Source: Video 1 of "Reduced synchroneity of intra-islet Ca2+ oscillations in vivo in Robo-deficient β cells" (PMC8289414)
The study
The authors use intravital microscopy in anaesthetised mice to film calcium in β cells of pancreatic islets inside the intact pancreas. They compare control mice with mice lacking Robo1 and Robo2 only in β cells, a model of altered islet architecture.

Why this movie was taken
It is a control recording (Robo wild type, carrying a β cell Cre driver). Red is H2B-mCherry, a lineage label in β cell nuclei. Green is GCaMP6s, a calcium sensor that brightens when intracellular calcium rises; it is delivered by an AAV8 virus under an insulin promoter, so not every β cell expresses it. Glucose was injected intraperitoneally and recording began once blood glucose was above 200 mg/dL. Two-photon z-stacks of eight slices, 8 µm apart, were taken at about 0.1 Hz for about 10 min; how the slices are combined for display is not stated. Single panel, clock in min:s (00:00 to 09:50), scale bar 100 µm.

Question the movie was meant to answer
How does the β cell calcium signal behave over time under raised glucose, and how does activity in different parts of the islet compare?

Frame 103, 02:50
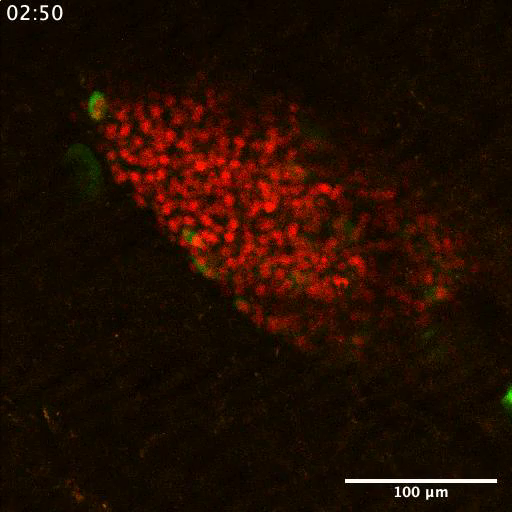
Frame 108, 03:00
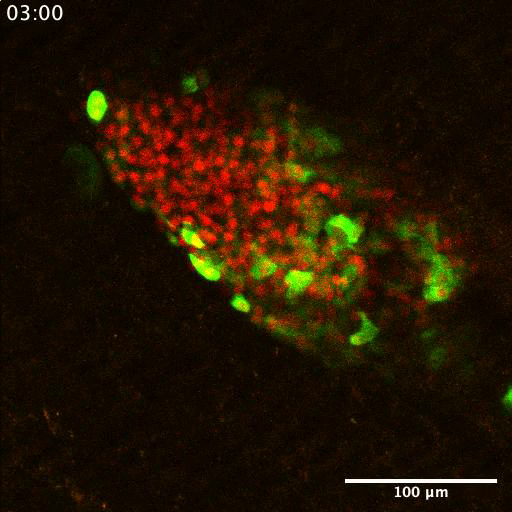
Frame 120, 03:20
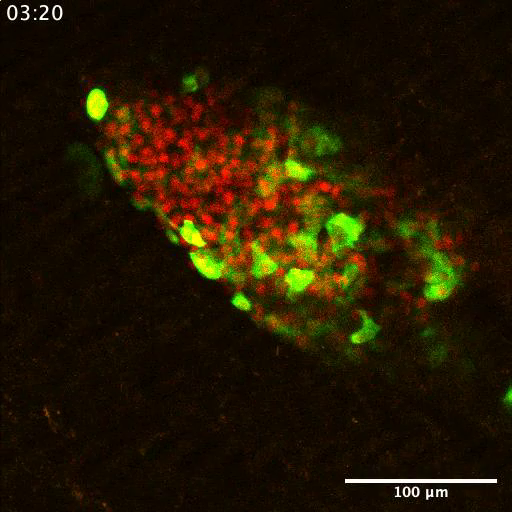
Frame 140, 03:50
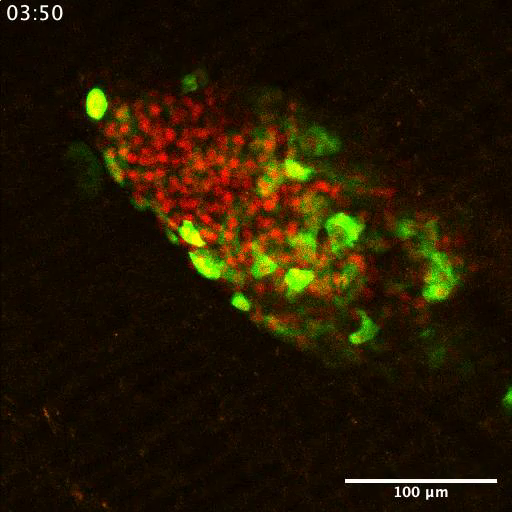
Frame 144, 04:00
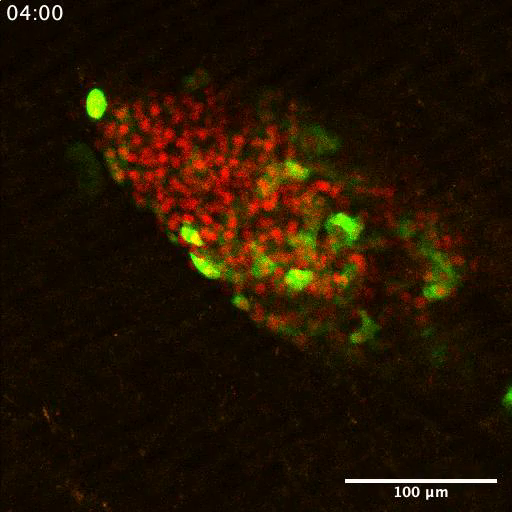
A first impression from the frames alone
The upstrokes were sampled at different stages and together suggest one repeatable recruitment order. Seen: at 06:00 only the far end, a neighbouring margin cell and nearby weak signal are up. At 09:00 the far end, the lower margin, parts of the interior and two edge cells are up, while the tip cell and its nearest edge cell are still low. At 03:00 nearly everything is up except the tip-half flank and upper interior, which fill by 03:10. The opening sample also shows the far end high while the tip-half flank is still rising. Inference: ordered by stage, these snapshots give far end and lower margin, then edge and interior, then tip cell, then tip-half flank. A stable order in vivo would suggest a persistent functional hierarchy, whereas leader position often shifts between cycles in isolated islets (PMC11820133). Sequential scanning of slices could impose the same fixed order.

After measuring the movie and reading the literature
Repeated islet calcium order mostly follows slice scanning
In one live mouse islet the same regions looked first in three of three calcium rises, but the order follows the depth of each cell closely enough that scanning eight slices in turn over about ten seconds probably created most of it, while a smaller real order is left untested.

Beta cells are electrically coupled, so at high glucose their calcium rises almost together. If the same cells always led in a living animal, that would suggest a lasting hierarchy. The deciding test, per-slice traces with true times, cannot be run on this merged movie.

What is seen: the partial images are real. There are 60 images, 10 s apart. The far end and lower margin are up at 06:00 with flank and tip near zero; more is up at 09:00; flank and upper interior lag at 03:00. Ranks agree at 0.64-0.88 across three rises. In 3 of 3 rises the whole sequence fits within about one stack period, and each image is eight slices taken in turn.

Figure 3D shows which slices each region occupies. I read a slice for 58 spots, not blind. Of 18 spots in z6-8, 17 are above the median in all three rises; of 22 in z1-2.5, 17 are below it in all three. Slice correlates with rise fraction at 0.72-0.83, and at 0.75-0.86 in 45 unsaturated spots. The fitted delay is 0.97 s per slice (0.78-1.13), where the Methods allow at most 1.25 s. None of 100 slice shuffles approaches that fit. After correction the tip leads in one rise and trails in two. Video 6 also splits by depth in three rises.

Several measurements cut against slice timing alone. Within z6-8, vertical position still predicts rise fraction in 3 of 3 rises, and adding it improves held-out fits in 3 of 3. A plane wave beats slice in one held-out rise. Rises 2 and 3 still agree at 0.69 after slice and position are removed. Some bright shallow cells are early, and only 2 of 6 deepest spots had started at 02:50.

I therefore hold, at about 80%, that scanning produced most of the listed order in this islet. Scan direction is inferred, and a real deep-to-shallow wave at that pace would look the same. A smaller lower-to-upper order may be real, or may come from coarse slice reading.

The authors simulated slow sampling and found phase-cell retention falling to roughly 0.7 at 10 s, but nothing there shows an offset between slices. Video 2 keeps rank over two slow rises that slice timing cannot explain. Leader stability has already been examined in isolated islets, where the axis changed substantially in 57% of 25, and in eye grafts.

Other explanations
1. Far-end-to-tip hierarchy as listed: about 5%. For: order repeats in 3 of 3. Against: little x effect after slice in 2 of 3 rises (0.27 in the third). Slice-corrected tip lead is +3.5, -2.4, -1.7 s, far end 0.0, +2.5, +0.8 s; corrected rank agreement 0.13, 0.39, 0.55. Values near 0 or 1 are clipped, so these are rough.

2. True deep-to-shallow wave: about 10%. Cannot be separated from scan time in this file. Against: it would have to match the scan rate.

3. A smaller real lower-to-upper order on top of slice timing: about 45%, as an addition. For: y effect within z6-8 in 3 of 3 rises, held-out gain in 3 of 3, residual agreement of rises 2 and 3. Fitted 1.68 s per 100 px (about 65 um), near 39 um/s, within the paper's range. Against: reading slices too coarsely would itself leave a repeatable residual; rise 1 agrees poorly with rise 2 (0.13). Row scanning within a frame would add at most about 0.2 s per 100 px (inference).

4. Saturation or drift: about 5%. Slice rho holds in 45 unsaturated spots; drift was up to about 10 px, mostly in the first cycle, and was registered. Saturation may explain bright cells 40 and 54 (inference).

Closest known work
Nearest opened: PMC11820133 (passages). Isolated islets, 3D light sheet above 2 Hz: about 60% of early cells retained between oscillations, wave axis changes substantially in 57% of 25 islets, a stable-axis islet also shown. Same question with adequate timing; differs in being ex vivo.
PMC8289414 (source, opened): waves and depth map for this islet, no cycle-by-cycle order.
PMC11996457 (opened, abstract only): islets grafted in the eye; leaders and hubs stable for at least seven days in vivo.
PMC6559992 (passages): the intravital method; synchronous oscillations.
PMC9506623, PMC13124488 (not opened; listing): first responders; review of subpopulations.
One search for slice-timing artefacts gave no direct match, which does not show that none exists. Left as new: only a possible in-plane residual in native pancreas, unproven.

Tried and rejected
Falls and plateau dips as a test: weak, mixed slice correlation, and lag and sampling predict the same sign. Spread equals stack period across movies: 10-90% spread is 2.0-7.5 s in video 6 and 4.6-5.4 s in video 7, but full ranges are 11.5-23.4 s and 9.9-17.4 s, longer than one stack, and interpolation ties spread to sampling, so not used as proof. Continuity from z8 at 02:50 to z1 at 03:00: only 2 of 6 z7-8 spots had started, so dropped. Single-cell comparison: cell 11 (upper left, z4-7) reached 0.84 at 03:00 when the diamond (z1, same x) was at 0.11, but it was only 0.04 at 06:00, -3.9 s after correction, so it is not decisive. First slice statistics failed on syntax and were rerun.

